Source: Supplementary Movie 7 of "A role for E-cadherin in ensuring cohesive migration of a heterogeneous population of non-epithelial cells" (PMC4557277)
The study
The authors film the posterior midgut migrating in living Drosophila embryos. It contains epithelial cells (PMECs) and mesenchymal cells, including interstitial cell precursors (ICPs). They change the level or trafficking of the adhesion protein E-cadherin and track the cells.

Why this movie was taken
It is an example of the movies used for nuclear tracking, here from an embryo overexpressing E-Cad-GFP in all midgut cells (the matching figure names the 48Y-Gal4 driver). StingerGFP labels the midgut nuclei; E-Cad-GFP is also a green fluorophore, shown here in the same greyscale. In tracking, nuclei under 3.5 µm across were taken as PMECs and those over 5.5 µm as ICPs. Single panel, two-photon microscopy, projection of 2 slices of 1.5 µm. It begins at the start of germband retraction, with frames stated as every 2 min; no clock or scale bar is visible in the frames seen. The file has 10 frames, and whether these are all the original time points is unsure. Embryo orientation is not stated.

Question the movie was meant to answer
How do the midgut nuclei move, in speed, direction and relative to their neighbours, when E-cadherin is overexpressed?

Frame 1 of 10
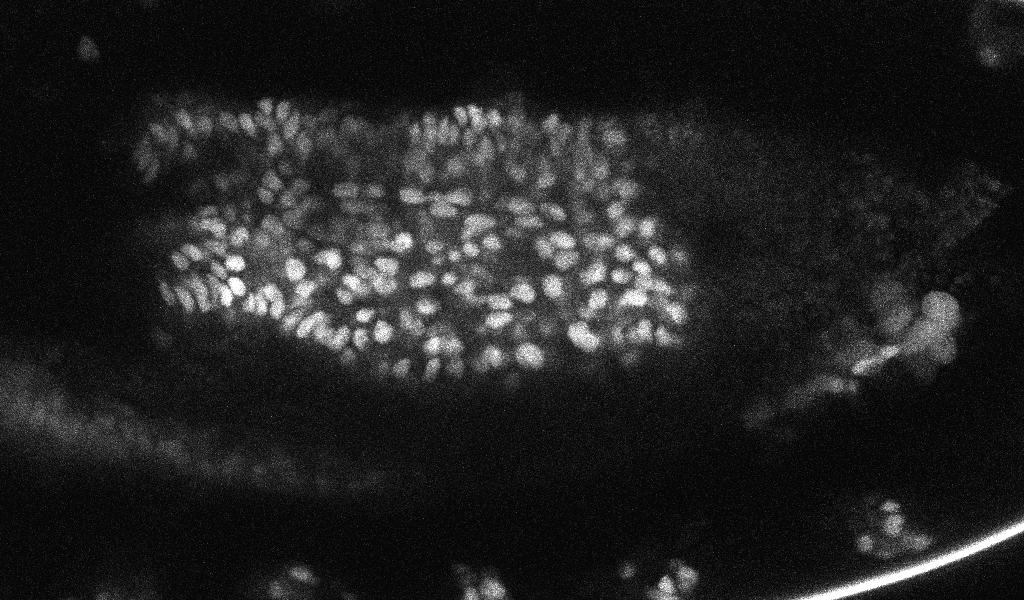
The posterior midgut (PMG) is filmed as it migrates, with StingerGFP in its nuclei. In fly embryos generally, this endodermal primordium loses its epithelial organisation, moves collectively along visceral mesoderm toward the anterior midgut, and then becomes epithelial again. PMECs travel on the outside, against the mesoderm, with ICPs sandwiched between them [PMC8167899]. E-cadherin is not lost in this transition but moves from junctions to dynamic membrane puncta, and without it migrating endoderm cells detach from one another [PMC6589075]. Raising it with E-Cad-GFP tests whether extra adhesion changes the nuclei's speed, direction or coordination.

At this start of germband retraction, the PMG is a cohesive, elongated mass with no nuclei clearly detached from it. Its cells are not uniformly arranged: slender nuclei stand side by side along parts of the margin, as in an epithelial-like layer, whereas rounder, less ordered nuclei fill much of the interior and one end. The small marginal nuclei are probably PMECs. The two largest bright nuclei are candidate ICPs by size, but they lie at or near the margin opposite the palisade-like row, where PMECs would be expected, and without a scale bar I cannot apply the size cutoffs. E-Cad-GFP does not resolve cell borders among the nuclei, so junctions cannot be judged. One frame cannot show which end leads. Separate labelled clusters near the embryo surface lie outside the PMG.

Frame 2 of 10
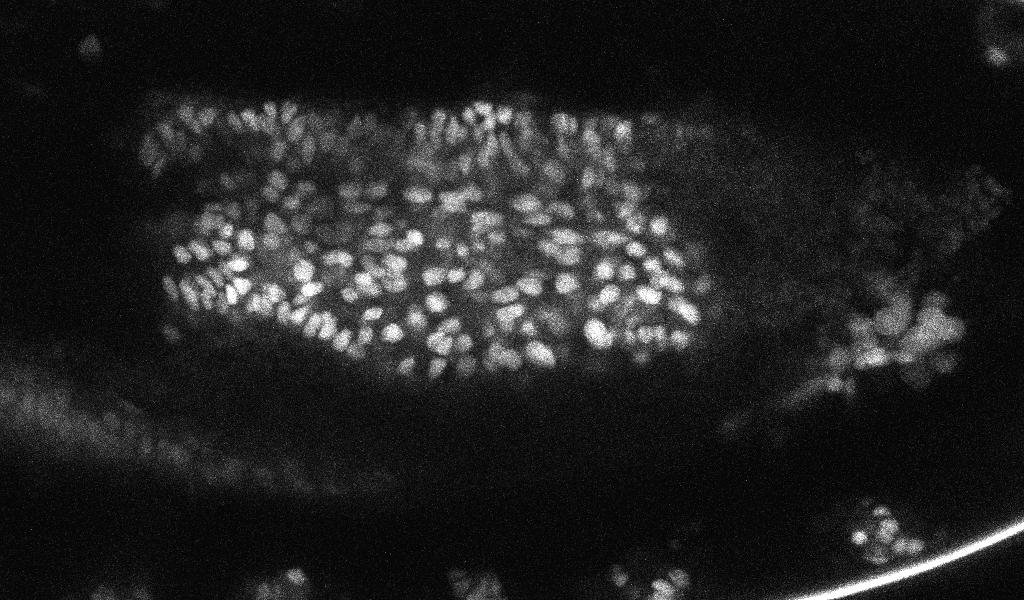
The PMG shifts as a cohesive mass rather than as individual cells. All of it moves the same way, but unequally: leading nuclei advance by nearly one nuclear width, those in the middle by about half that or slightly more, and the opposite end by a little over a third. The mass therefore lengthens slightly. Within the front, the margin opposite the palisade already goes farther than the palisade side. The main clusters and the largest bright nuclei remain recognisable beside the same neighbours. Gaps between some interior nuclei change a little, but I see no clear neighbour exchange and no nucleus leaving the group.

Such coordinated movement would be expected if E-cadherin junctions pass pulling forces between cells, but without a control it cannot be credited to the extra E-Cad-GFP. The advancing end may be the migrating front. Alternatively, the retracting germband may be carrying the tissue passively and stretching it; these nuclei alone cannot separate the two. Outside the PMG, the labelled cluster at the embryo surface nearest the front shifts the opposite way by about half a nuclear width, so the motion is not simply the whole embryo drifting.

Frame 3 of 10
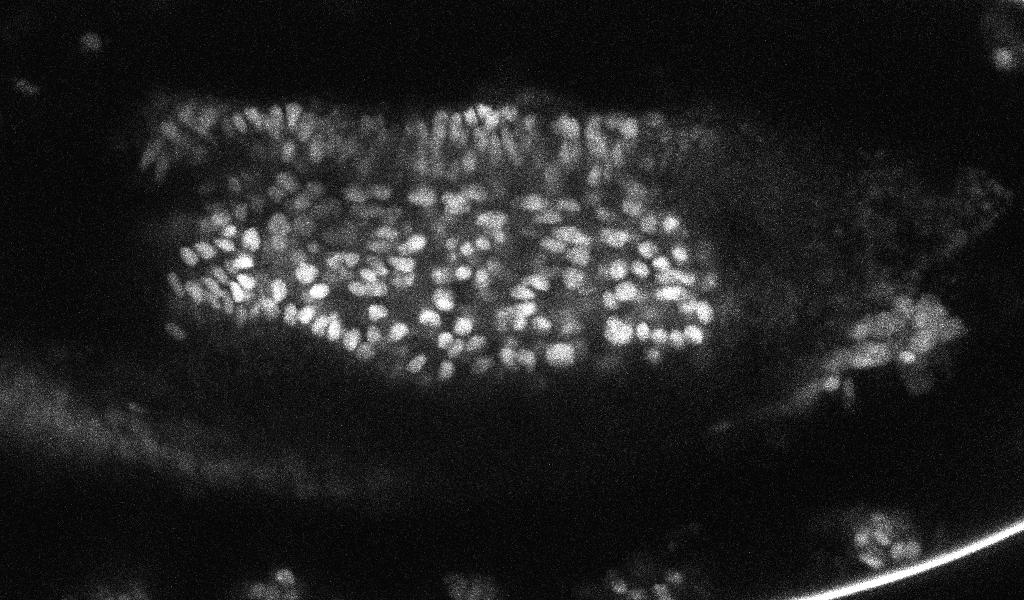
The PMG keeps advancing toward the same end, but its parts move at different rates. Nuclei at the advancing end shift by roughly one nuclear width, those in the middle by about half that, and the opposite end only creeps along, so the mass stretches further. The movement also varies across the tissue: the palisade-like margin of slender nuclei lags, while the opposite margin runs ahead near the front.

Two of the largest nuclei, candidate ICPs, move slightly farther than the small nuclei beside them, and one closes up on the row of small nuclei ahead. They still keep the same neighbours, so this is local slippage rather than clear cell exchange, as expected if adhesive contacts hold while the tissue deforms.

The gradient argues against rigid drift, but fits either a pulling front or uneven drag from surrounding tissues, including the retracting germband. Two large nuclei over one interval cannot establish that ICPs are faster.

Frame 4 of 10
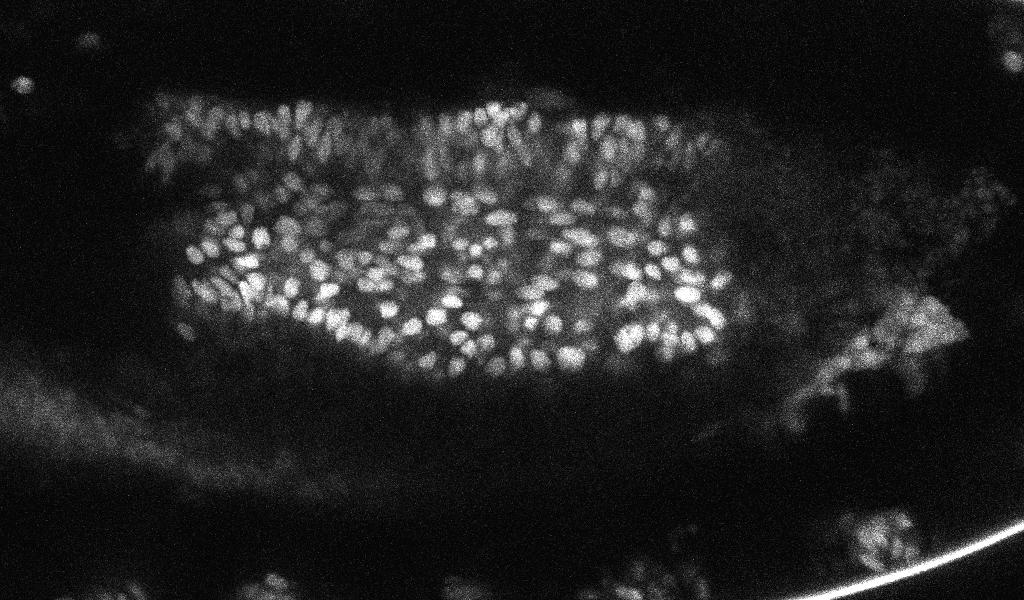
The PMG now moves more nearly as one body. The rear nuclei, which had only crept, advance almost as far as most front and middle nuclei, by a little under a nuclear width, and the palisade-like margin lags much less than before. Lengthening therefore largely pauses. One explanation is that the rear is being pulled along through adhesive contacts; another is a more uniform push from surrounding tissue during germband retraction. The surface cluster and the clump ahead hardly shift, while the strand leading from that clump slides back toward the PMG, so whole-embryo drift is unlikely.

Local slippage continues. Along the margin opposite the palisade, a trio of small nuclei moves farther than the rounder nuclei just inside it, while two small nuclei at the front also surge slightly ahead. The two candidate ICPs now keep pace with adjacent small nuclei, so their earlier lead was not sustained. Neighbours mostly remain together. Additional slender nuclei appear ahead of the palisade, but may simply have entered the thin imaged slab.

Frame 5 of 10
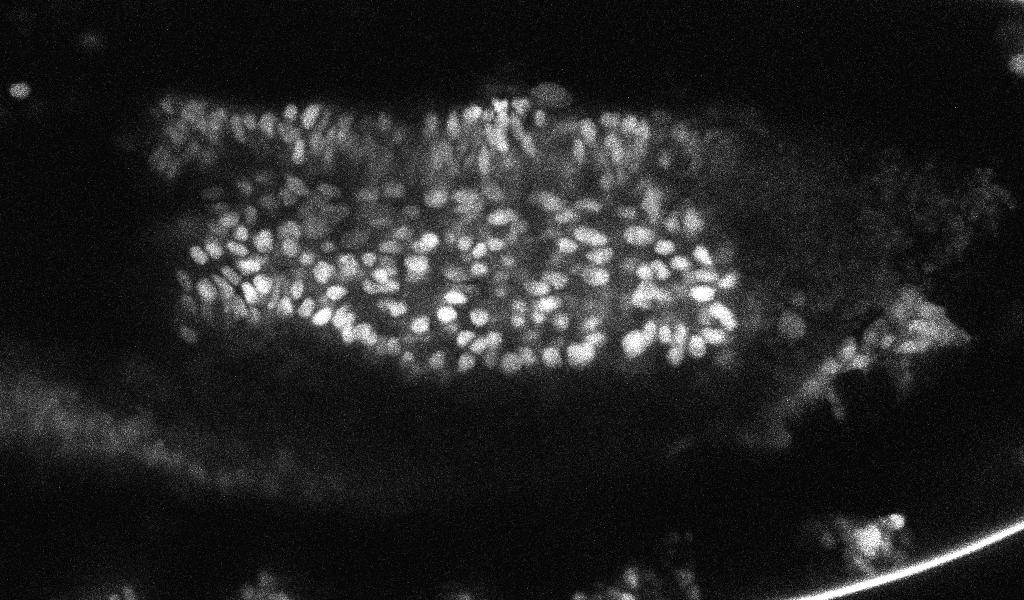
The PMG stretches again, because its front half now outpaces its rear. The leading nuclei advance by about half to one nuclear width, whereas those at the trailing end move only a few tenths of one. The catch-up seen in the last interval was therefore temporary, suggesting that strain builds and eases along a cohesive tissue. Traction at the front with drag behind would explain this, but so would uneven pulling by the retracting germband.

The two candidate ICPs keep pace with, or trail, nearby small nuclei; the leading small ones go clearly farther. This gives no support to ICPs being faster. Along the margin opposite the palisade, several small nuclei close gaps between them, and adjacent bright interior nuclei advance unequally, yet clear neighbour exchange is still lacking. Adhesive contacts may be allowing the tissue to deform without cells breaking away.

A faint, isolated round nucleus appears ahead of the front. It was not seen leaving the PMG and probably entered the thin slab from another depth.

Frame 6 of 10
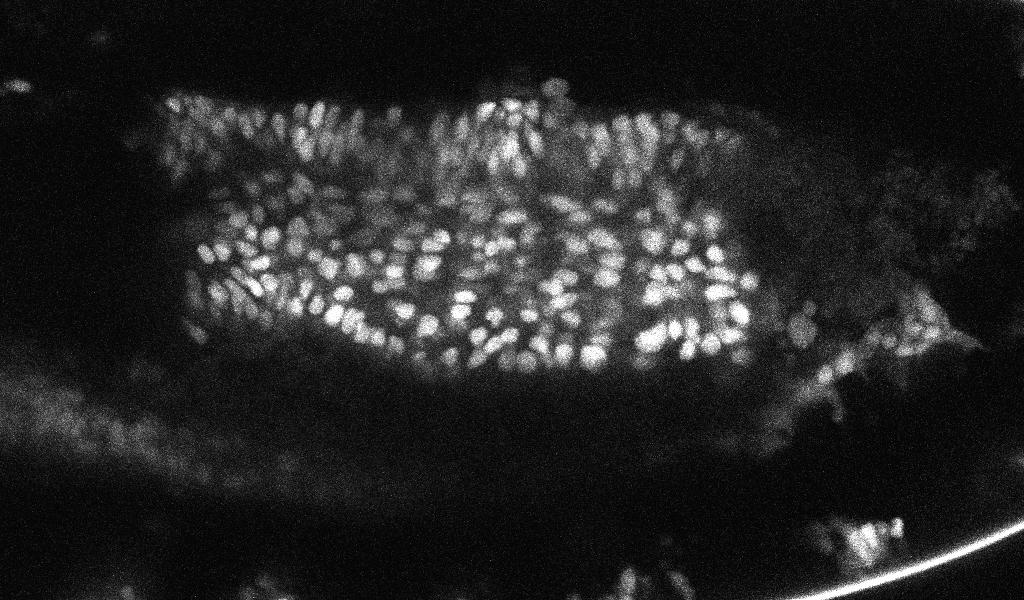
The PMG keeps advancing and stretching: nuclei in the middle of its leading edge move by a little more than a nuclear width, most central nuclei by somewhat less, and the rear by roughly half. The lead has shifted within the front. The small nuclei in its corner opposite the palisade, part of the margin that earlier ran ahead, now trail those in the middle of the edge. Different parts of a cohesive front therefore seem to take turns leading, possibly because traction or resistance varies locally.

Recognisable neighbours still stay together, consistent with adhesive contacts holding as the tissue deforms. The two candidate ICPs roughly keep pace with nearby small nuclei; the front one now merges with a small neighbour in the projection, so its size and step are uncertain.

The isolated nucleus ahead persists but moves less than the leading edge, so the PMG gains on it. The nuclei of the labelled strand beyond shift slightly back toward the PMG, and the distant clump stays put apart from a thin spike that lengthens from its far side. Tissue ahead is therefore not all being carried forward with the PMG, which weakens simple passive carriage without excluding germband forces.

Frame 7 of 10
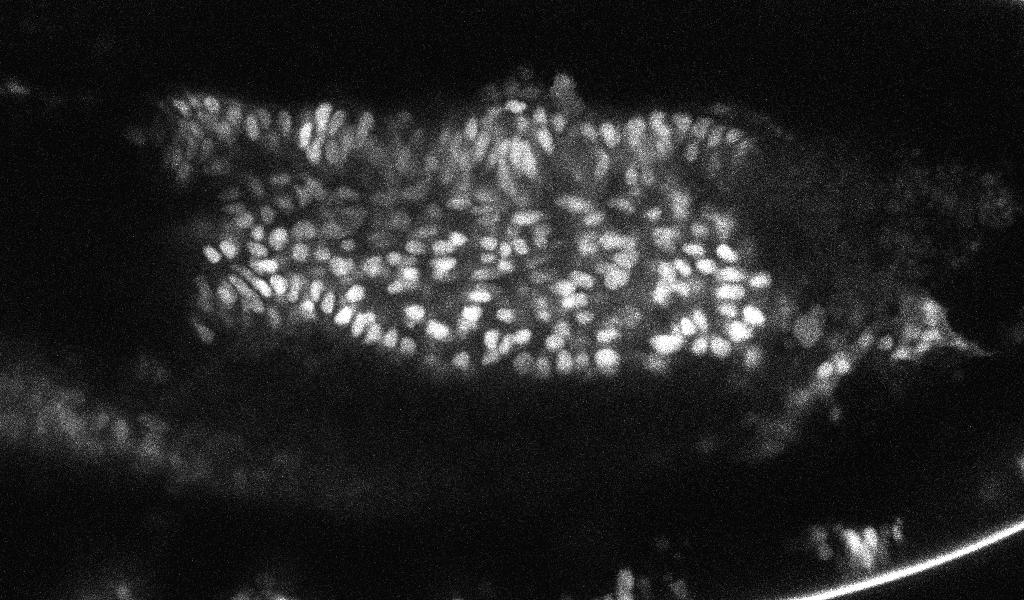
The PMG keeps advancing, but stretching now concentrates behind its middle. Many central nuclei move by roughly one nuclear width, whereas most leading-edge nuclei move somewhat less and the rearmost by only about half. The middle is therefore catching up with a front that has slowed, so strain seems to be passed backward through the tissue, as adhesive contacts under tension would allow. Uneven carriage by the retracting germband could produce the same pattern.

The front half bunches slightly. The front candidate ICP, still merged with a neighbour in the projection, presses toward the small nuclei ahead, which advance unequally and crowd closer together. This is another brief ICP lead, too limited to show intrinsically faster migration. The front of the palisade-like margin also keeps pace with the middle, unlike its earlier lag.

Most recognisable neighbours stay together, with no clear detachment. The isolated nucleus ahead moves less than the leading edge, so the PMG continues to gain on it.

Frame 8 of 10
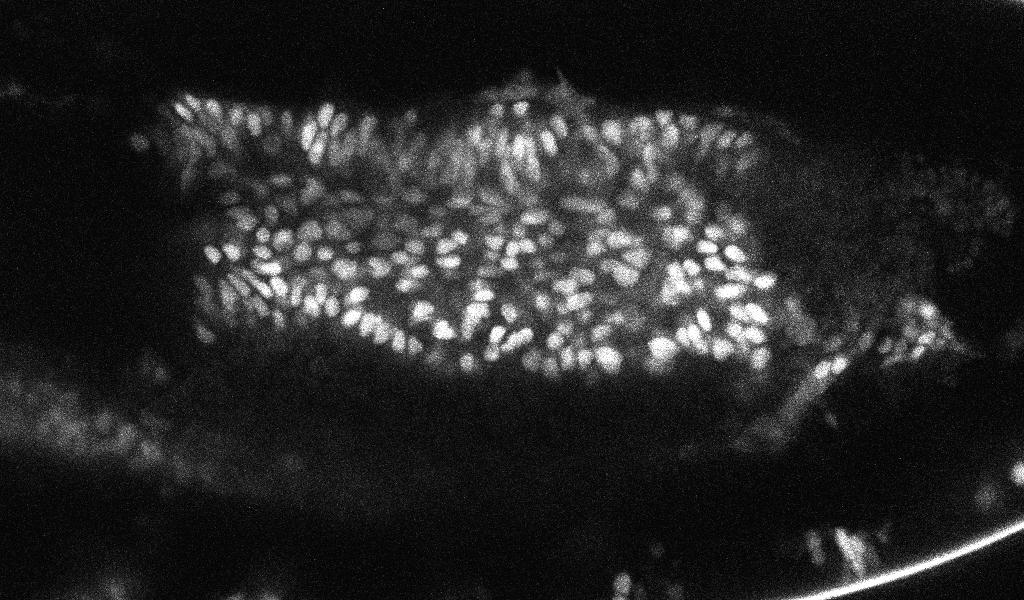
The PMG slows unevenly. The rearmost nuclei scarcely move and central ones advance by about a third of a nuclear width. At the front, nuclei toward the palisade side still advance by roughly three quarters of a width, whereas the margin opposite the palisade almost stops. The front therefore shears, with the side that led earlier now held back, and the tissue still stretches slightly. Two of the foremost nuclei shift only by about a quarter of a width, while small nuclei just behind close up on them. Local resistance along that margin, with adhesive contacts redistributing tension, could explain this bunching; movement out of the thin slab could contribute.

Both candidate ICPs hardly advance, but the small nuclei beside them on the same margin stall too, so this is a regional stall rather than a lag particular to ICPs. The front one has separated from the small neighbour it overlapped, which now lies ahead of it, so last interval's apparent ICP lead probably came from merging the two.

The faint nucleus and strand ahead do not move forward with the front, which weakens simple carriage by that surrounding tissue but does not exclude germband forces. I still see no nucleus detaching.

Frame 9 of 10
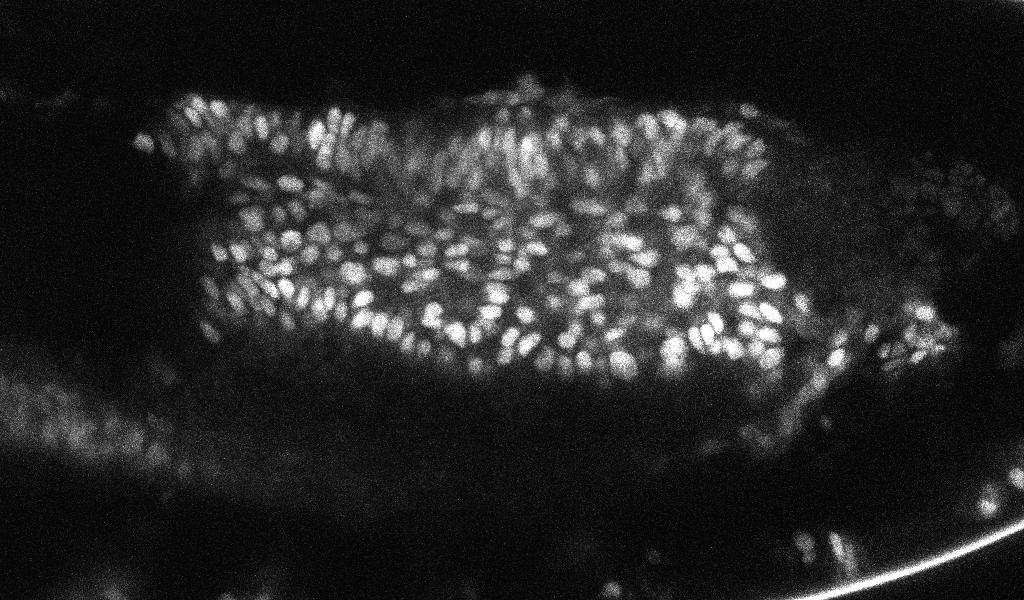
The PMG picks up again after its brief slowdown, and its midportion along the margin opposite the palisade, part of the side that had just stalled, moves fastest. There a row of small marginal nuclei and the rearward candidate ICP advance together by about one nuclear width, still in the same order. Most leading nuclei and the front ICP move somewhat less, and the rearmost by about half. Strain has again shifted behind the front, as expected if adhesive contacts transmit tension, although outside forces could do the same.

Movement also varies across the tissue: nuclei near and within the palisade-like margin lag behind the opposite side, reversing the last interval's shear without clear neighbour exchange. Both ICPs move with the small nuclei beside them, having stalled with them before, so they follow their region rather than move on their own.

The front has almost reached the nuclei ahead of it, while the distant clump barely moves, arguing against whole-embryo drift. Brighter nuclei at the palisade's two ends have probably entered the thin slab rather than migrated there.

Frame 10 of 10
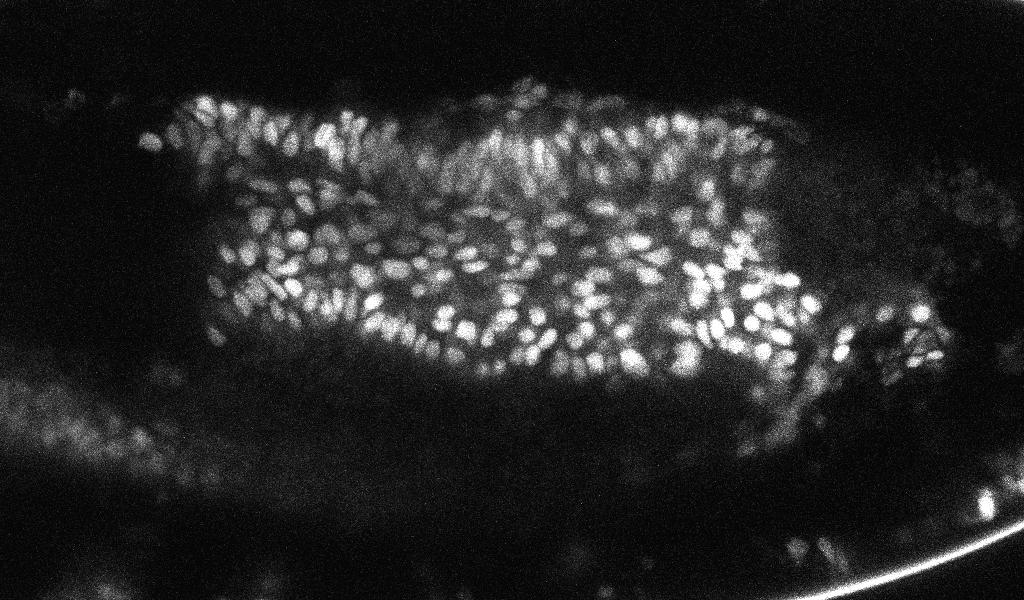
The PMG keeps advancing and slightly stretching, but it moves more evenly across its width. Many leading and middle nuclei move by nearly one nuclear width and the rearmost by roughly half. The palisade-like margin now keeps pace, so the last interval's shear was temporary. Lags that repeatedly recover are expected if adhesive contacts couple the cells, though uneven germband forces remain possible.

The front candidate ICP closes slightly on the row of small nuclei ahead, while the rearward one moves about as far as its small neighbours. The front one is now indented and two-lobed, so overlapping nuclei may have inflated its apparent size; the rearward one remains a smooth, large oval. Nuclei just beyond the front shift much less, and the PMG nearly abuts them.

Across these ten frames, the E-Cad-GFP-overexpressing PMG moves directionally and cohesively, with strain shifting along it and no clear detachment or sustained ICP lead. Without a control here, the movie cannot show whether extra E-cadherin alters speed or coordination.

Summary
The posterior midgut (PMG) migrates as a cohesive mass that stretches as it goes. In fly embryos generally, its cells migrate along visceral mesoderm. E-cadherin, linked to actin through catenins, can hold neighbours together and transmit force between them; migrating endoderm cells that lack it detach from one another [PMC6589075].

If the ten frames are consecutive, at 2 min each, the movie spans 18 min. Over it the leading nuclei travel a little under twice as far as the rearmost, in one direction, and the PMG lengthens by about a tenth. The front leads early (0-4 min), the rear catches up (4-6 min), and the front draws ahead again (6-10 min). The middle catches up (10-12 min), the tissue slows, most of all at the rear and along the margin opposite the palisade (12-14 min), then advances again (14-18 min). Neighbours mostly stay together, and I see no detachment.

Adhesive contacts sharing tension could explain these alternating lags, but forces from the retracting germband remain possible. By the end, the PMG nearly abuts labelled nuclei ahead of it.

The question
Partly. Under E-cadherin overexpression, nuclei move directionally and collectively; comparing frames 1, 6 and 10 shows the advance and the front-to-rear gradient. Typical front movement varies from about 0.6 to 1 nuclear width per frame, slowest into frame 8. Without a scale bar or certain frame interval, I cannot give absolute speeds.

Neighbour relations are largely kept, with only local slippage (frames 3-10). Two candidate ICPs travel about as far as the leading small nuclei, keep nearly constant spacing and stall with their neighbours, so they show no sustained lead or lag. Their identity is uncertain, because they lie at or near the outer margin whereas ICPs normally lie inside the PMEC layer [PMC8167899].

The paper's wild-type tracking movie is also directional and cohesive, with a front-to-rear gradient and one transient slowdown, so these features cannot be credited to extra E-cadherin. Typical nuclei there move about 0.9 nuclear width per frame, against about 0.7 here, and neighbours move no less uniformly. That hints at slower, not tighter, migration, but it is one embryo each, in thin projections without a scale bar.

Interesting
First, the surface cluster nearest the front creeps opposite to the PMG, by over one nuclear width from frames 1 to 6, and the strand ahead slides back toward the PMG by about two (frames 1-10). This could reflect germband or surface-tissue movement. Confidence is moderate, because these cells change shape. Co-tracking epidermis, visceral mesoderm and PMG, or blocking retraction, would test mechanical coupling.

Second, the palisade-like margin becomes more continuous from frames 1 to 10. It could mean epithelial reorganisation, perhaps favoured by adhesion, but confidence is low: nuclei may simply enter the thin slab, and the wild-type movie also shows a slender-nucleus margin. Deeper stacks with membrane and polarity markers, compared with controls, would decide.

Third, the compact clump ahead loosens into separate nuclei as the PMG approaches (frames 1, 8, 10). Labelled cells also lie ahead of the PMG in the wild-type movie, so they are not produced by overexpression. They may be target or bridging cells, or unrelated tissue changing depth. I am confident of the change in appearance, but not of its cause. Lineage markers and volumetric tracking would identify them; ablation would test whether they guide or pull the front.

